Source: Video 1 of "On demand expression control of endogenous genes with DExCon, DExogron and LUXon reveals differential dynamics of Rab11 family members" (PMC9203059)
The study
The authors use CRISPR knock-in to place a doxycycline-inducible promoter (TRE3GS) and a fluorescent protein at the start of endogenous Rab11 family genes in human A2780 ovarian cancer cells, so that the normal transcript is blocked and the tagged protein is made when doxycycline is added. They call this DExCon. Rab11 proteins are small GTPases involved in membrane transport.

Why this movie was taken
It is part of testing live imaging of cells carrying two DExCon knock-ins, mNeonGreen-Rab11a (green) and mCherry-Rab11b (red), after 24 h doxycycline. Microtubules are labelled with 400 nM siR-Tubulin (far red, shown blue). Spinning disc confocal, 63×, one frame every 2.67 s for 5 min in total. Scale bar 20 µm. The same field is shown in five panels: tubulin alone (top left), tubulin with Rab11a (top middle), tubulin with Rab11b (bottom left), apparently Rab11a with Rab11b, where overlap looks yellow (bottom middle, not labelled), and a large merge (right).

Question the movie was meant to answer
Where are the induced Rab11a and Rab11b in a living cell, and how do they behave over time relative to each other and to microtubules?

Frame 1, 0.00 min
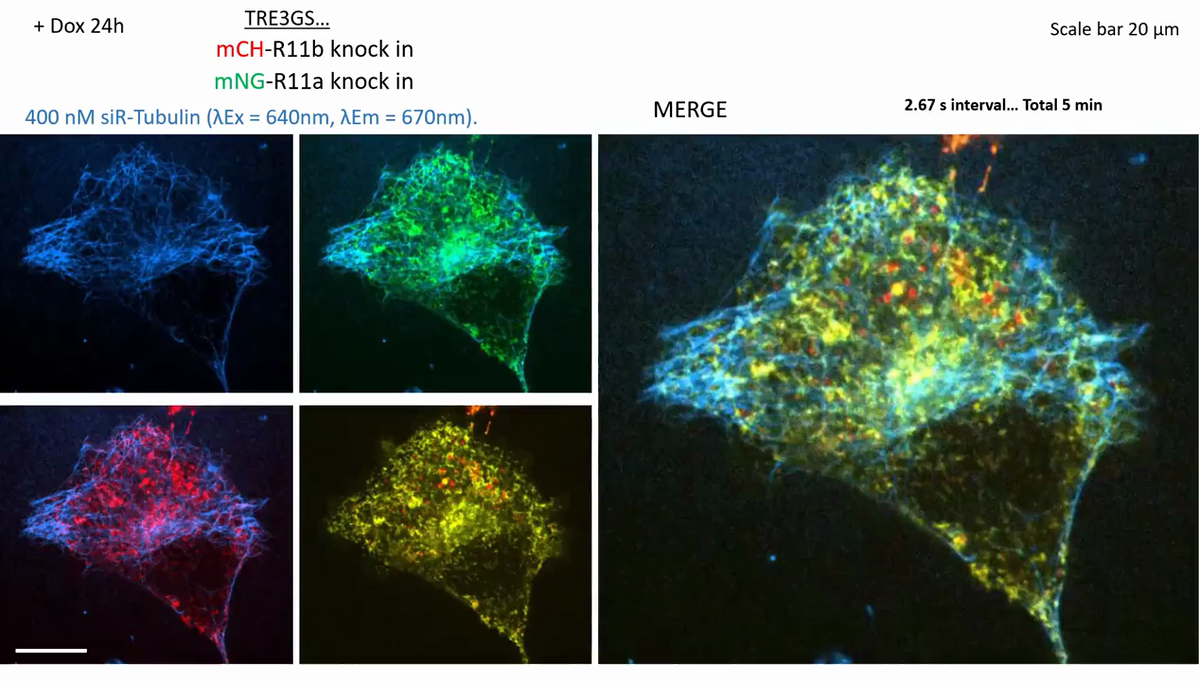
This single A2780 cell has been making tagged Rab11a and Rab11b from their own gene loci for 24 h on doxycycline. Both proteins sit largely on the same membranes: most puncta and tubule-like elements carry mNeonGreen-Rab11a and mCherry-Rab11b together. From other work, GTP-bound Rab11 on recycling endosomes recruits effectors, including FIPs and myosin V. These help sort receptors such as integrins and transferrin receptor back to the surface, while dynein and kinesin carry the endosomes along microtubules.

siR-Tubulin shows filaments converging on a dense focus, probably around the centrosome, and bundling into the lateral protrusions and a narrow tail. The two Rabs are concentrated at that focus, as expected of a pericentrosomal recycling compartment, and vesicles also populate the periphery and tail. The adjoining region poor in microtubules and Rab11 is probably the nucleus.

Some rounded bodies are dominated by mCherry. They may be Rab11b-rich carriers, but mCherry survives acid and proteases better than mNeonGreen, so they could equally be lysosomes holding degraded fusion protein.

The movie can test whether the two Rabs travel together and follow microtubules. One frame shows only shared location, and siR-Tubulin, being taxane-based, may itself stabilise the tracks.

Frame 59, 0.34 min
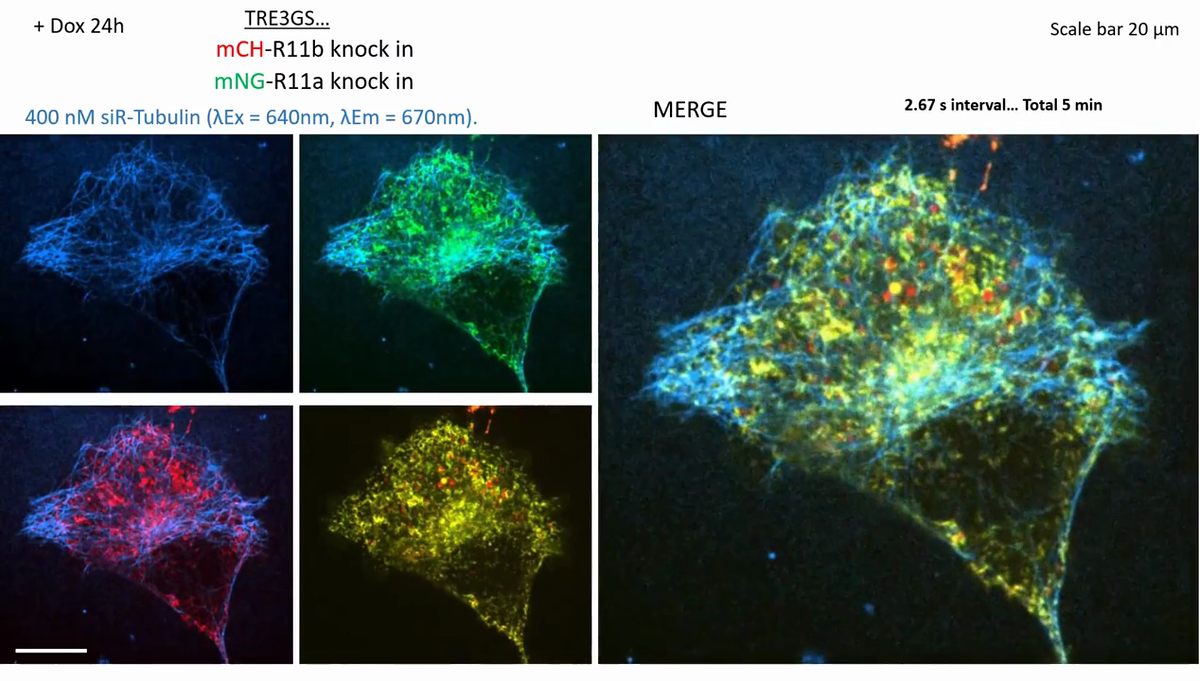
Over these 20 s the cell keeps its recycling system in place while the small carriers within it turn over gradually. The pericentrosomal pool of Rab11a and Rab11b holds its position, but the vesicles inside it change arrangement at least as fast as those in the lateral protrusion, where much of the mesh of puncta and short tubules is still recognisable at the end. About half of the fine puncta stay within 0.3 µm of a starting position, so many are probably paused, tethered or shuffling in place while others leave. Motors running at around 1 µm/s, as known from other cells, would carry a vesicle many micrometres in this time, and I cannot follow such a run along one microtubule. Both Rabs still mark most of these membranes, so their populations redistribute without separating.

The large rounded bodies barely move: a body rich in both Rabs sits beside mCherry-dominated neighbours, one of them directly against it, and each keeps its own composition. That makes fast Rab11b-only carriers less likely and fits lysosomes or other slow endosomes, without proving either.

The microtubule array hardly changes, so the vesicle movement is not simply the cell changing shape; siR-Tubulin may contribute to that stability.

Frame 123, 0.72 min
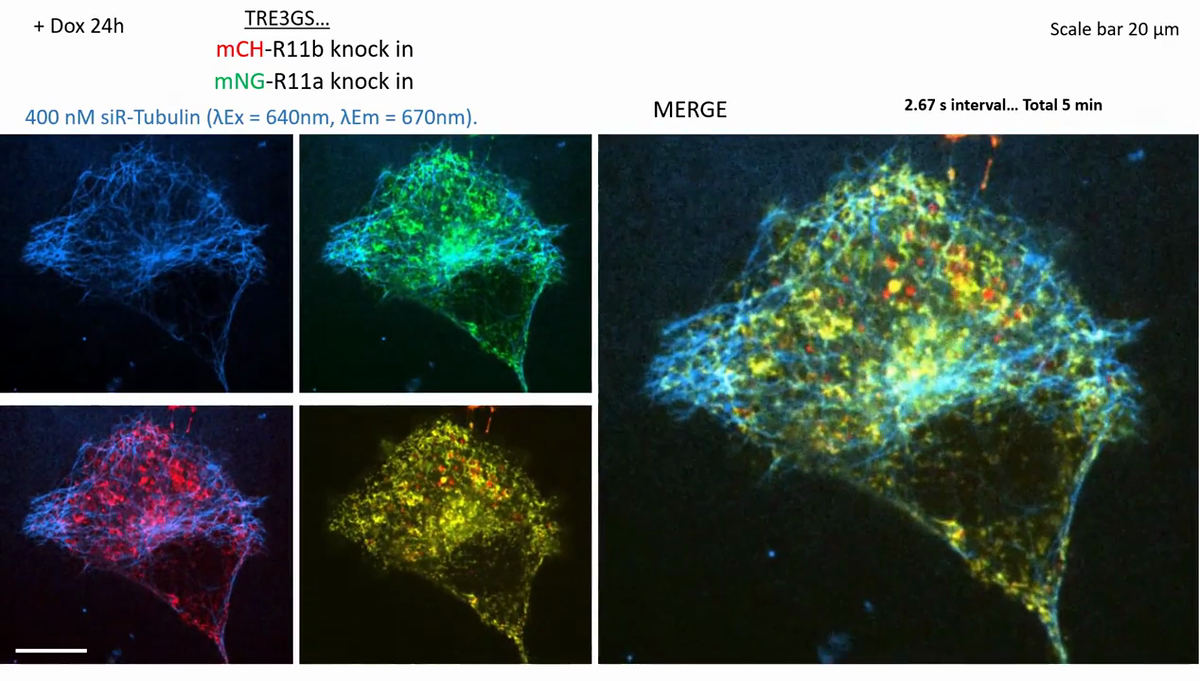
The cell continues in the same steady state, with mobile small carriers moving around stable hubs. Over these 23 s the pericentrosomal pool and the large Rab11-positive cluster beside it keep their places. The fine puncta and short tubules around them, and those along the tail margin, keep changing arrangement. Both Rabs still label most of these membranes, so neither isoform is visibly sorted into its own moving population. The persistent clusters are probably recycling endosomes that exchange carriers, but I cannot see a carrier bud or fuse here.

The large both-Rab body and its mCherry-dominated neighbours only jiggle, and they have now kept their compositions for over 40 s. If they exchange membrane, it is too little to even out the two labels. That fits slow degradative compartments, though tethered endosomes remain possible.

Stationary mCherry-dominated strands also lie outside the cell, perhaps shed membrane, so mCherry signal alone need not mark functional Rab11b.

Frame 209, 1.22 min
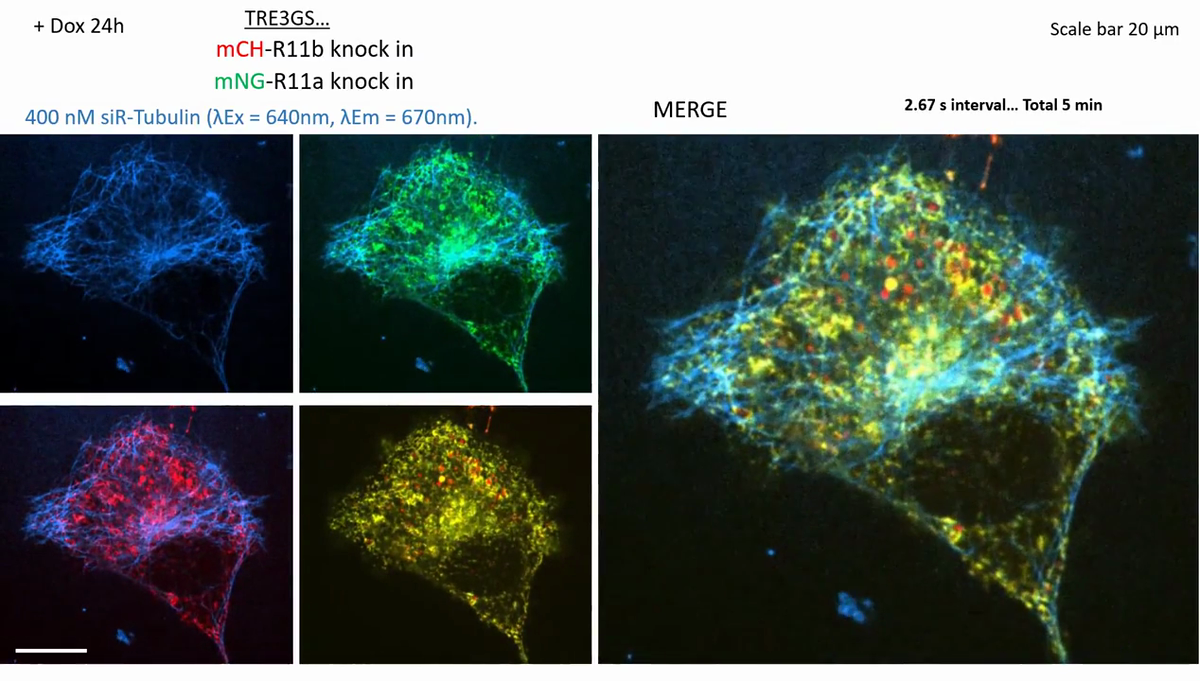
The cell keeps its Rab11 hubs anchored for another 30 s while their membrane is remodelled. The large cluster beside the pericentrosomal pool stays in place but starts to loosen, its bright core parting into smaller pieces that still carry both Rabs. This is probably endosomes shifting, tubulating or exchanging carriers, although I cannot resolve fission, and a slight focus change could add to it. Co-labelling through this rearrangement suggests that Rab11a and Rab11b share the membrane rather than merely sitting in neighbouring vesicles.

In the tail-margin cluster, an mCherry-dominated spot that was already faintly present becomes distinct and then persists. Its mCherry stays about the same while the mNeonGreen over it falls by roughly half, so it has more probably been uncovered as membranes bearing both Rabs moved off it than newly arrived. Loss of mNeonGreen within the spot would look similar.

Fewer Rab11 puncta and microtubules now cross the dark oval, which supports its identity as the nucleus; the focal plane has probably risen slightly from the cell's underside. The main microtubule bundles and the large rounded bodies hold their places, so remodelling remains local.

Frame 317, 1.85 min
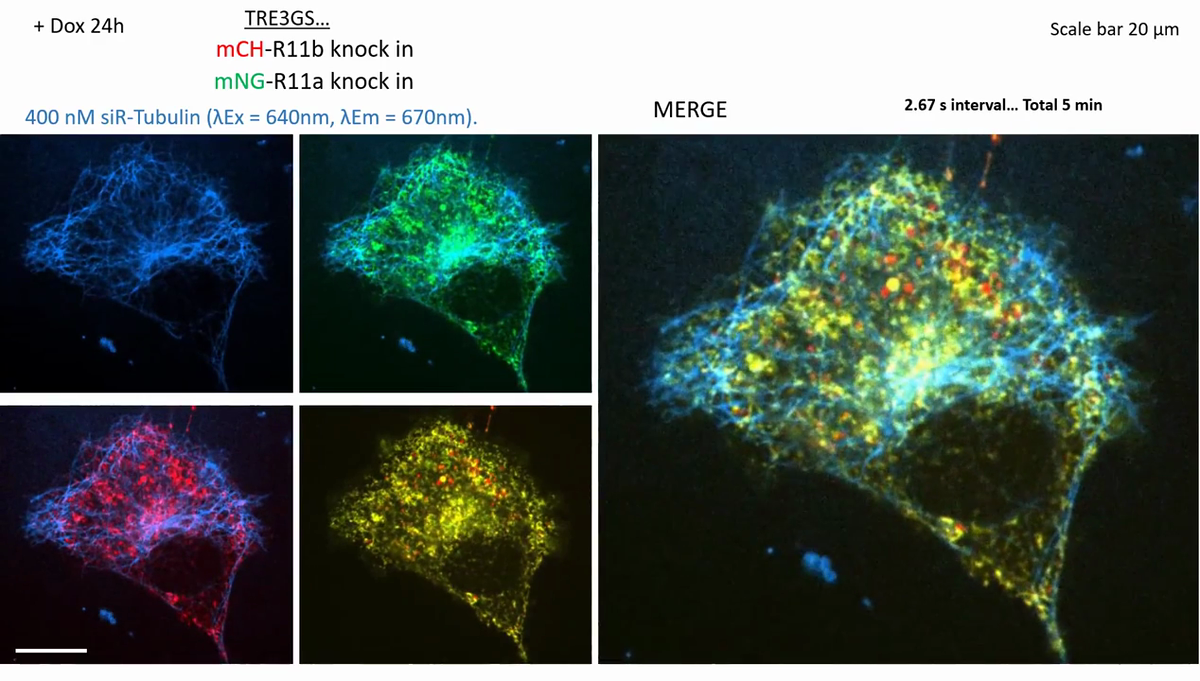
The cell maintains the same division between anchored hubs and small carriers for another 38 s, but the bright end of its tail begins to draw in. The Rab11- and tubulin-rich end moves about half a micrometre toward the cell body and becomes bulb-like, leaving a fainter extension beyond it. This may be the start of tail retraction, although a rising focal plane could also dim the thin tip.

The pericentrosomal Rab11 pool remains at the microtubule focus, its membranes still fanning outward roughly as the microtubules do. That fits endosomes held there by a balance of dynein and kinesin pulling, though alignment alone does not show transport along a track.

Toward the lateral protrusion, a compact cluster carrying both Rabs keeps nearly the same size as fine puncta shift around it. The larger cluster between it and the pool continues to separate into pieces, so neighbouring hubs need not be remodelled together.

The mCherry-dominated spot at the tail margin persists throughout, so it is a lasting compartment rather than a passing carrier. The large both-Rab body and its mCherry-dominated neighbours have stayed close together for nearly two minutes without their labels evening out, which further argues against rapid membrane mixing. The main microtubule bundles again hold their places.

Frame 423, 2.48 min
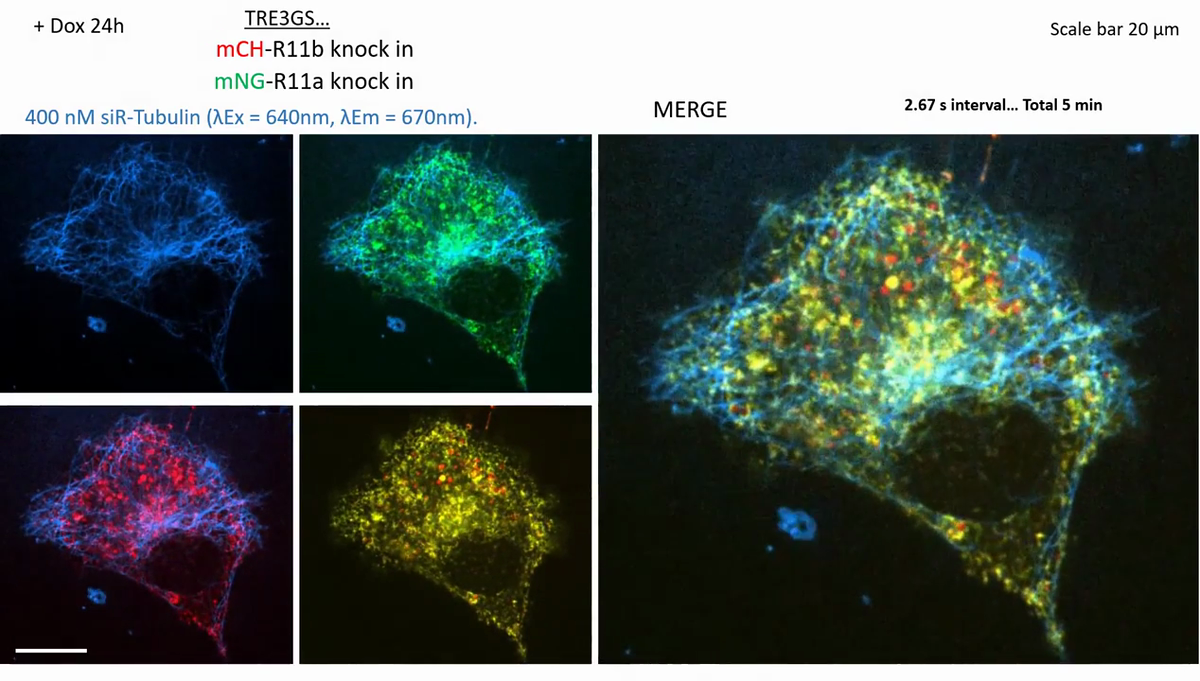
The cell keeps its Rab11 hubs anchored over these 38 s, but one of them comes apart. The large cluster between the lateral protrusion and the pericentrosomal pool breaks into discrete pieces, mostly carrying both Rabs, and leaves a compact rounded body rich in both Rabs standing apart beside an mCherry-dominated one. This is probably endosomes shifting apart or tubulating; I cannot resolve fission. The smaller cluster toward the lateral protrusion stays compact, so a general focus change is unlikely to explain the whole break-up. The pericentrosomal pool stays at the microtubule focus, and fine puncta and short tubules keep rearranging with Rab11a and Rab11b still mostly together.

The bright end of the tail draws in by roughly another half micrometre, again with a faint extension beyond it, so retraction and loss of focus both remain possible.

The large both-Rab body, its mCherry-dominated neighbours and the tail-margin mCherry spot all keep their compositions. From other work, Rabs cycle between membrane and cytosol with the help of GDI, so a stable label ratio need not mean the same molecules stay put. A body that exchanged both Rabs with the cytosol might be expected to gain Rab11a, so persistent mCherry dominance modestly favours mCherry trapped inside lysosomes. Rab11b-selective recruitment remains possible.

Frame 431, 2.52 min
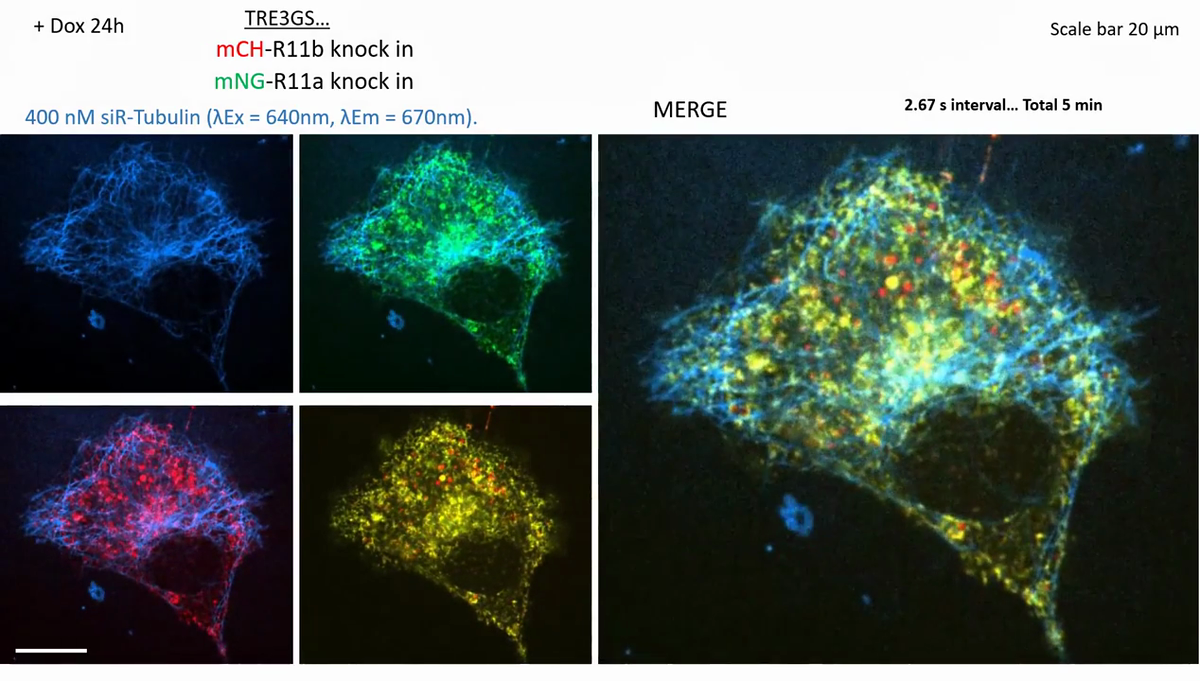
The cell does not visibly change state over this interval of about 3 s, which spans two new images. The pericentrosomal Rab11 pool, the cluster toward the lateral protrusion and the main microtubule bundles all hold their places. The large both-Rab body and its mCherry-dominated neighbours keep their compositions.

The short step does say something about how the carriers move. Most puncta carrying Rab11a and Rab11b can still be matched to within 0.3 µm, whereas over 20–40 s half or more have shifted further or been replaced. A carrier running steadily at 1 µm/s would travel about 3 µm in this time, so most resolvable carriers are probably paused, tethered or jiggling at any moment. Intermittent motor-driven runs, together with diffusion, could then produce the slower turnover. The smallest and fastest carriers may still escape matching at this frame rate, and no run along a microtubule is resolved here.

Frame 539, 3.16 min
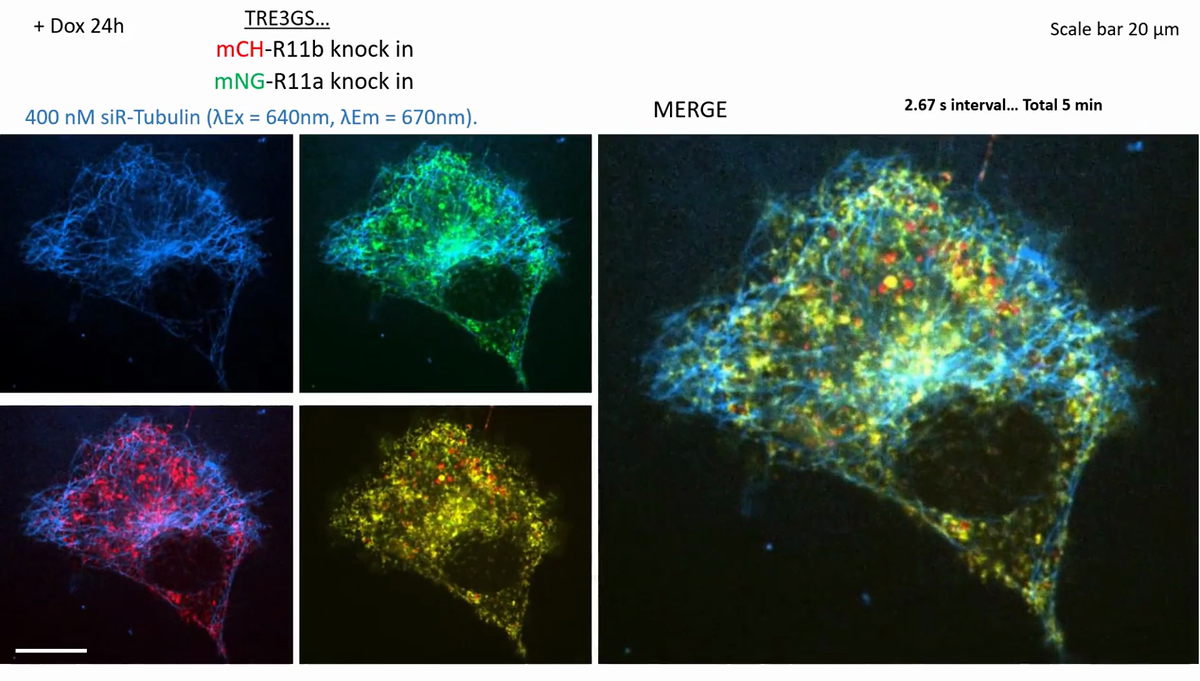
The cell keeps its overall Rab11 layout, with the large cluster between the lateral protrusion and the pericentrosomal pool still thinning out. Its pieces continue to carry Rab11a and Rab11b together, so dispersal does not visibly sort the isoforms. The rounded both-Rab body left beside it stays bright and compact.

The cluster toward the lateral protrusion behaves differently. It grows slightly and then shrinks by about a fifth near the end, but remains one compact mass rather than breaking into pieces. It is probably a set of tethered endosomes, or one convoluted compartment, that changes outline; a small focus change could account for a difference of this size.

The pericentrosomal pool remains at the microtubule focus, and the main bundles hold their places, so local dispersal needs no wholesale change in the tracks. The bright end of the tail draws in by a few tenths of a micrometre more. The large both-Rab body, its mCherry-dominated neighbours and the tail-margin mCherry spot also persist with similar compositions, again behaving as slow compartments rather than mobile recycling carriers.

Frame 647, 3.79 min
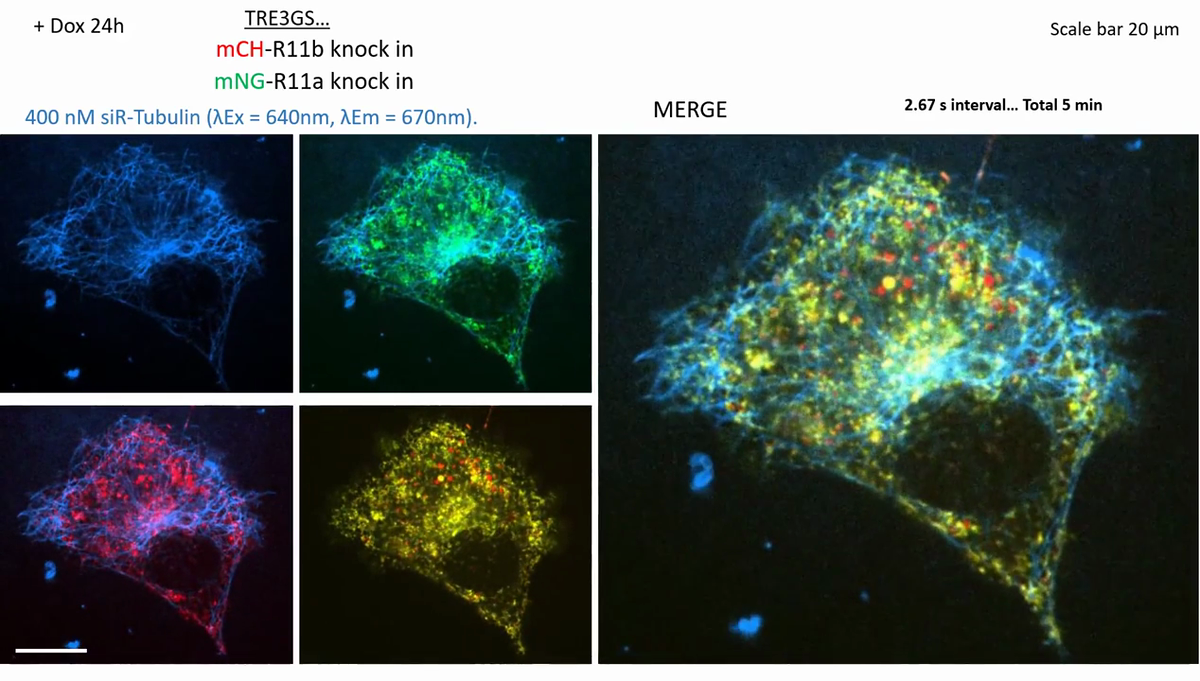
The cell keeps its Rab11 hubs anchored, and the cluster toward the lateral protrusion returns to its earlier extent after a slight shrinkage. It is no brighter and does not visibly assemble from separate pieces, so the change fits a persistent group of endosomes, or one convoluted compartment, altering its outline. Both Rab11a and Rab11b stay on it. Between this cluster and the pericentrosomal pool, the once-large cluster thins further, leaving smaller pieces around the rounded both-Rab body.

Near the large rounded bodies, an mCherry-dominated body at the edge of the mixed cluster becomes more distinct, while the cluster itself keeps about the same area. The body was already there, so rearrangement of the membranes over it probably exposed it, rather than Rab11b being newly recruited. The pericentrosomal pool and main microtubule bundles stay in place.

The far-red bodies appearing outside the cell carry neither Rab visibly and change shape and position freely, so they are probably floating debris or dye aggregates, not microtubules leaving the cell.

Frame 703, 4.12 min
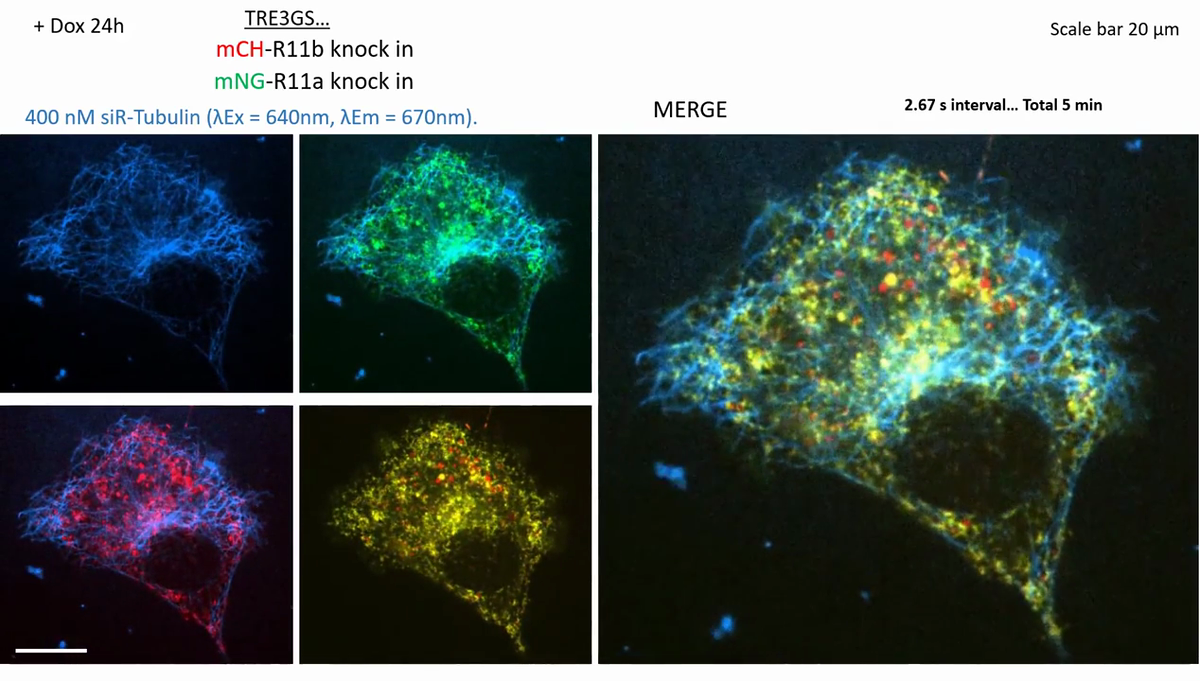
The cell holds its Rab11 layout for another 20 s, and the large, slow compartments keep the contacts they have had since the movie began. One mCherry-dominated body still lies directly against the large body carrying both Rabs, about 1.6 µm from centre to centre as before, and another stays slightly apart on the other side. The labels remain distinct side by side, so minutes of contact have not evened them out. From other work, late endosomes and lysosomes often touch, and only some contacts lead to fusion. This could be such a contact, but overlap at different depths would look similar.

The cluster toward the lateral protrusion keeps its size within its usual range. Its membranes still carry Rab11a and Rab11b together, and fine puncta around it continue to shift. The bright end of the tail draws in a little further, with a faint extension remaining beyond it. The pericentrosomal pool, the tail-margin mCherry spot and the main microtubule bundles persist, so the steady state continues.

